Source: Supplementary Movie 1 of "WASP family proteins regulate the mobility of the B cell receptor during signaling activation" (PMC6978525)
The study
The authors let primary mouse spleen B cells spread on supported lipid bilayers coated with a fragment of antibody against the B cell receptor (BCR), which triggers BCR signalling. They image the cell surface touching the bilayer and ask how the actin network and its regulators affect the movement of the BCR and its co-receptors.

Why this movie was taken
It follows the BCR and CD19, a stimulatory co-receptor, together in one living B cell on a bilayer. Left panel, red: BCR, labelled with AF546 antibody fragment. Middle panel, green: CD19, labelled with AF488 anti-CD19. Right panel: both channels overlaid, so overlap looks yellow. The legend calls these TIRF images, although the related main-text passage describes instant SIM. It says the movie is taken 2 minutes after spreading initiation; the printed clock runs from 2 to 300 s, about 2 s per frame. No genotype or drug is stated. A scale bar is drawn, but its length is not given.

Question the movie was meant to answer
How are BCR and CD19 distributed in the contact zone relative to each other, and how do their distributions change over time?

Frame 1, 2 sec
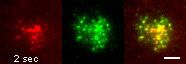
A mouse B cell is pressing its membrane onto a fluid bilayer that carries tethered antibody fragment, which stands in for antigen on another cell. As BCRs bind the fragment they gather into microclusters, where in B cells generally Lyn and Syk phosphorylate the receptor's signalling chains. CD19, held in the membrane with CD81, is phosphorylated in turn and recruits PI3K and Vav, amplifying the signal. Beneath the membrane, actin both fences in receptor diffusion and, by flowing inward, can carry clusters toward the centre. The movie asks whether the BCR and its co-receptor travel together or sort apart as the contact matures.

The cell has already engaged the bilayer and begun concentrating receptor: bound BCR forms an irregular, off-centre aggregate with fainter puncta around it, above the weak haze of unbound fragment on the bilayer. CD19 occupies a wider footprint, as many discrete puncta reaching the contact edge, but it is also dense where BCR is densest, so the two overlap most there. Most outer CD19 puncta sit on a small BCR punctum of their own, faint but two to five times brighter than its surroundings; a few CD19 puncta near the edge have hardly any. Small shared microclusters therefore exist even far from the main aggregate, although the anti-CD19 label could itself promote some clustering. One frame cannot show whether these clusters are moving inward.

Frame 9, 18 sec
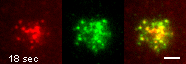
The BCR is consolidating in its main aggregate while its outer microclusters stay coupled to CD19. The aggregate's lower lobe merges more tightly with the rest and brightens modestly, and some faint BCR puncta beside it are lost or absorbed. CD19 also condenses along this region, though the left arm of the aggregate remains relatively BCR-rich, so enrichment is not in fixed proportion.

The clearest evidence of coupling is a peripheral punctum at the upper right: BCR and CD19 shift together along the contact margin over successive frames. Its path is largely sideways rather than straight inward, so local membrane or actin movement could be carrying both receptors. Clusters on the opposite flank barely move, which argues against uniform inward flow at this stage and suggests they are held by cortical actin or slowed by the many receptor-fragment bonds within each cluster. BCR brightens modestly in several outer pairs, so these shared microclusters are probably still recruiting receptor.

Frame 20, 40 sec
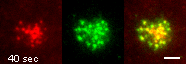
The BCR is drawing into a more compact core while the co-receptor resolves into discrete clusters around it. The lower lobe of the BCR aggregate closes up with the rest, so the core becomes rounder, while the extended left arm keeps its signal and stays attached. Dense CD19 beside the core breaks into separate puncta, and brighter CD19 clusters develop along the lower margin. Several of these gain matching BCR puncta, as does one on the right flank, suggesting shared microclusters are still forming or becoming resolvable. At least one lower CD19 cluster has little BCR, so coupling is incomplete.

Movement remains local. The upper-right pair drifts until about 26 s and then largely stays put, while the lowest BCR punctum creeps slightly inward. The left-flank CD19 cluster stretches and rounds up again without travelling. Cortical actin probably corrals or tethers most clusters more than it sweeps them centrally, but actin is not labelled here.

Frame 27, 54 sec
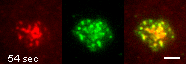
The contact is reshaping unevenly, drawing some shared clusters toward the core while its right flank pushes outward. The upper-right BCR-CD19 pair, nearly stationary earlier, moves inward together after about 46 s and approaches the dense central region. Over the same interval, two CD19 puncta on the right flank shift outward with the expanding edge, at times carrying faint BCR; the upper one then slows while the lower continues. Local protrusion and retraction driven by actin probably explain these opposing motions better than one cell-wide inward flow.

The BCR core becomes denser, and several small puncta below it consolidate into fewer clusters. CD19 across that core turns more diffuse and dims somewhat, so the centre becomes relatively BCR-rich; the co-receptor may be leaving or failing to accumulate in proportion. The left-flank CD19 cluster elongates, with BCR still alongside, suggesting local shear or tethering. A new upper-edge CD19 punctum has little BCR, again showing incomplete coupling.

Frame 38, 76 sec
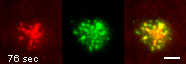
The cell is gathering receptor and co-receptor into a shared zone at the upper right while the right margin pulls back, reversing the earlier protrusion there. Neighbouring CD19 puncta coalesce into a dense patch, clearest from about 66 s. The BCR punctum beside it becomes continuous with the core, so BCR and CD19 join this region together. CD19 puncta on the right flank move inward or fade, consistent with local retraction and probably actin-driven transport.

Clustering is reversible elsewhere: the bright lower-right CD19 cluster breaks up and dims by about 66 s, whereas BCR puncta nearby line up beneath the core. Near the lowest edge, a BCR-CD19 pair becomes clearer. CD19 over the core stays diffuse while BCR stays dense, so the centre is still BCR-rich. The left-flank pair rounds up, then stretches in a new direction without travelling far, which favours tethering under changing local force. Farther out, a CD19 punctum with little BCR marks the left margin.

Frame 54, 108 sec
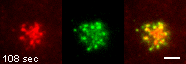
The cell is pulling its contact inward, most clearly on the left, and CD19 is settling into discrete clusters around a BCR-rich core. The upper-left BCR and CD19 puncta move toward the core together, whereas the pair below them on the left flank hardly travels, so inward transport remains local. As this margin withdraws, an outlying CD19 punctum is left separated from the main footprint, with faint BCR from about 92 s; a thin membrane tether may hold it there. A narrow CD19-bearing extension on the right flank at 82 s is gone by 86 s, probably a brief actin-driven protrusion.

BCR condenses into two stronger clusters just below the core, and by 92 s a shared cluster sharpens on the right flank. The upper-right CD19 patch tightens and partly resolves into subclusters. Central CD19 dims, perhaps partly by bleaching, but BCR there stays dense. At the lowest edge, BCR fades while CD19 persists, so that pair has partly uncoupled.

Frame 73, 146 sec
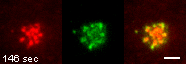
The cell is holding its receptors in a compact contact where BCR stays tightly clustered while CD19 loosens and shifts toward the rim. On the left flank, the shared cluster stretches and its CD19 brightens until about 120 s. Its CD19 then dims and spreads from about 126 s while BCR remains, so that cluster becomes BCR-rich. CD19 may be exchanging out of a more stable BCR scaffold, although bleaching could add to the dimming.

Fusion continues locally: the two upper-left puncta draw together into one shared cluster, and the two lowest CD19 puncta close up into a bright, still BCR-poor cluster by 146 s. At the upper right, CD19 now extends outside the BCR, weakening their earlier overlap. A faint CD19-bearing bulge at the lower right at 126 s is gone by 134 s, probably another brief protrusion. The detached left punctum keeps both receptors without rejoining, consistent with anchoring to the bilayer.

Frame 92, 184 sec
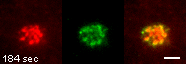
The cell reels its outlying receptor cluster back into the contact. The left punctum stays almost still until about 166 s, stretches toward the cell at 172 s, then moves quickly inward and reaches the margin by 184 s. Faint BCR accompanies its CD19, so both receptors probably travel as one unit. This corrects the suggestion of lasting anchorage: attachment to the bilayer was temporary, and the abrupt return fits a membrane tether shortening under actin or membrane tension, though the upper-left margin also reaches toward it.

Elsewhere the contact rounds up. The lower margin withdraws, and its BCR-poor CD19 cluster loses its separate tip; by 184 s CD19 there lies largely with the lower BCR clusters, so they overlap again. CD19 is increasingly arranged in clusters around a dimmer centre, whereas BCR stays dense there and joins into a thicker band along the right side. The lower-left BCR cluster hardly moves while its CD19 stretches and regathers, suggesting that CD19 is more mobile than the bilayer-bound receptor.

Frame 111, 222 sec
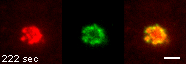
The B cell is sorting its receptors within a contracting contact: BCR fuses into a dense mass while CD19 becomes a clustered ring around it. The separate BCR puncta of the core close up, especially along the right, into a nearly continuous aggregate. Central CD19 is already low and hardly changes, while CD19 around it brightens as the contact area shrinks by about a fifth, so the ring stands out from about 202 s and is clearest at 210-216 s, when the centre carries about 0.7 of the rim signal. Uniform bleaching cannot explain that pattern, and persistent central BCR argues against the membrane lifting off. Crowding by BCR probably limits CD19 there, or CD19 dissociates as clusters mature; in mouse B cells on a similar bilayer, contraction packs BCR clusters more densely, and Syk and SHIP-1 are lost from the densest ones (PMC10715734). Sorting is incomplete, because the ring still overlaps the outer BCR.

The recovered left punctum dims and loses its identity by about 196 s, so its contents probably merge or disperse. A lower-right bulge carrying both receptors peaks near 194 s; its CD19 then largely fades while a dimmer BCR patch stays beside the core, so the membrane may withdraw from a site where bound receptor persists. The lower-left BCR cluster remains separate, so even late coalescence is local.

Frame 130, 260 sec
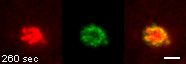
The BCR core is absorbing its last large outlier while the cell renews a protrusion through the CD19 ring. The lower-left BCR cluster, which has only crept inward since the first minute, lengthens toward the core and is continuous with it by about 248 s. Its earlier isolation was therefore a delay in coalescence. CD19 forms a band along the same bridge, so some co-receptor stays with the merging BCR.

At the lower right, the bulge returns at the BCR patch left by the one near 194 s. Its CD19 comes in two pulses, near 232 s and more strongly near 242-244 s, then drops but persists at 260 s, outlasting the earlier bulges. BCR there brightens in step and stays higher than before, suggesting that repeated actin-driven spreading adds bound receptor at the same site. A smaller CD19-rich bulge at the upper edge peaks near 254 s and partly recedes. The contact has therefore stopped shrinking and slightly regains area.

The ring around the CD19-poor centre persists, so sorting is sustained. CD19 now reaches slightly beyond BCR along the left and upper margins, while its overall dimming could be bleaching or receptor loss.

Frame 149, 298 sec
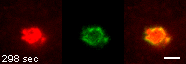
The B cell finishes the movie with its sorting intact: BCR fills a compact core, with CD19 concentrated around it in a narrower ring. The cleft between the two left-hand BCR lobes narrows and the gaps inside the core become shallower, but a small gap and the cleft remain, so clusters are still packing together rather than fully fused. The upper-edge CD19 bulge recedes by about 272 s, and the ring draws in along the top, leaving its brightest clusters at the upper and upper-right rim. These still overlap the outer BCR, so CD19 is depleted from the centre rather than separated from the receptor altogether.

At the lower right, CD19 weakens by 266 s, recovers briefly, and is low again at 276 s; it then returns quickly, is strong by 280 s and forms a distinct cluster by 292 s. BCR gathers there too, ending brighter than at any earlier time. The bulge was therefore not steadily maintained. BCR stays visible throughout, so bound receptor probably marks a site where actin-driven membrane contact is renewed and CD19 re-enters. A small upper-left CD19 projection peaks near 276 s and is gone by 284 s, so the margin remains active.

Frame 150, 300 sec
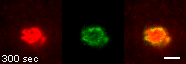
The B cell holds the same arrangement over these last two seconds: CD19 still rings a compact BCR core, brightest along the upper rim, and the lower-right outgrowth keeps both receptors. The sorting is therefore stable on this timescale, although the ring still overlaps the outer BCR.

Small BCR-poor gaps remain inside the core, and the cleft between its left-hand lobes is still open. Near-saturated BCR signal makes these gaps hard to judge, so slight changes in them between frames mean little. The core is better read as closely packed microclusters than as one fully fused mass. CD19 stays dim across the center even where BCR is dense, so these gaps do not appear to be refilled by co-receptor. Crowding or weaker CD19 association in mature clusters remains the probable cause, but this movie alone cannot separate the two.

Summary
The B cell binds antibody fragment on the bilayer through its BCRs and gathers them into microclusters that join a dense core. CD19 amplifies BCR signalling in B cells generally; signalling was not measured here. At 2 s BCR formed an irregular aggregate with outlying puncta, most of them paired with CD19, and CD19 covered a wider area but was densest over BCR. Until about 108 s many clusters moved or grew as BCR-CD19 pairs, some drifting inward while others hardly moved and the right margin protruded and retracted. From about 60 s the CD19-bearing contact shrank, to about half its starting area by 222 s, while bound BCR signal rose by at least a fifth and its core grew denser. A detached left cluster was reeled in between about 166 and 184 s. By 202-222 s BCR was a dense mass ringed by CD19. The lower-left BCR cluster joined by about 248 s, and the ring persisted to 300 s beside a lower-right outgrowth carrying both receptors. Actin probably drives and restrains these movements, as in other B cells where Arp2/3-dependent actin drives BCR coalescence and contraction (PMC6591008, PMC10715734), but it was not labelled.

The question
BCR and CD19 begin largely overlapping and then partly sort: BCR becomes a central core, while CD19 is depleted over it and enriched around it. The change is gradual. CD19 in the centre was about 1.5 times the rim at 2 s, about equal to it at 110-140 s, and about 0.7 of it by 210 s, then roughly steady. Uniform bleaching cannot change that ratio. The ring still overlaps outer BCR. The movie answers the descriptive question clearly for this cell, but only partly overall. It shows one cell, total CD19 signal falls to about a third, from bleaching or receptor loss, and near-saturated BCR hides detail in the core. The labelled fragment may also miss unbound BCR. The movie cannot say why they sort, or whether actin does it.

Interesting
1. At the lower-left cluster CD19 fell by about a quarter between 118 and 146 s while BCR held or rose, then CD19 partly regathered by about 190 s. The recovery argues against bleaching alone and suggests that CD19 exchanges through a more stable BCR scaffold; exclusion by crowding is also possible. Confidence is moderate. Photobleaching recovery or single-molecule tracking of both receptors, with monovalent anti-CD19 label, would test this.

2. The detached left cluster stayed almost still until about 166 s, then returned within about 18 s with both receptors. A membrane tether could have shortened under actin or membrane tension, retrieving bound receptor. The return is clear, but the tether is a guess. Membrane and F-actin labels, with acute actin inhibition, would test it.

3. At the lower-right outgrowth CD19 came and went at nearly the same place, peaking near 194, 232, 243 and 292 s and nearly fading between some peaks, while BCR stayed visible and grew overall. Bound BCR may mark a site for renewed contact and CD19 entry. The pulses are clear, but confidence in this reading is low, because membrane height could change the signal. A membrane dye or interference reflection imaging, plus a PI3K product sensor, would separate contact from recruitment and show signalling.

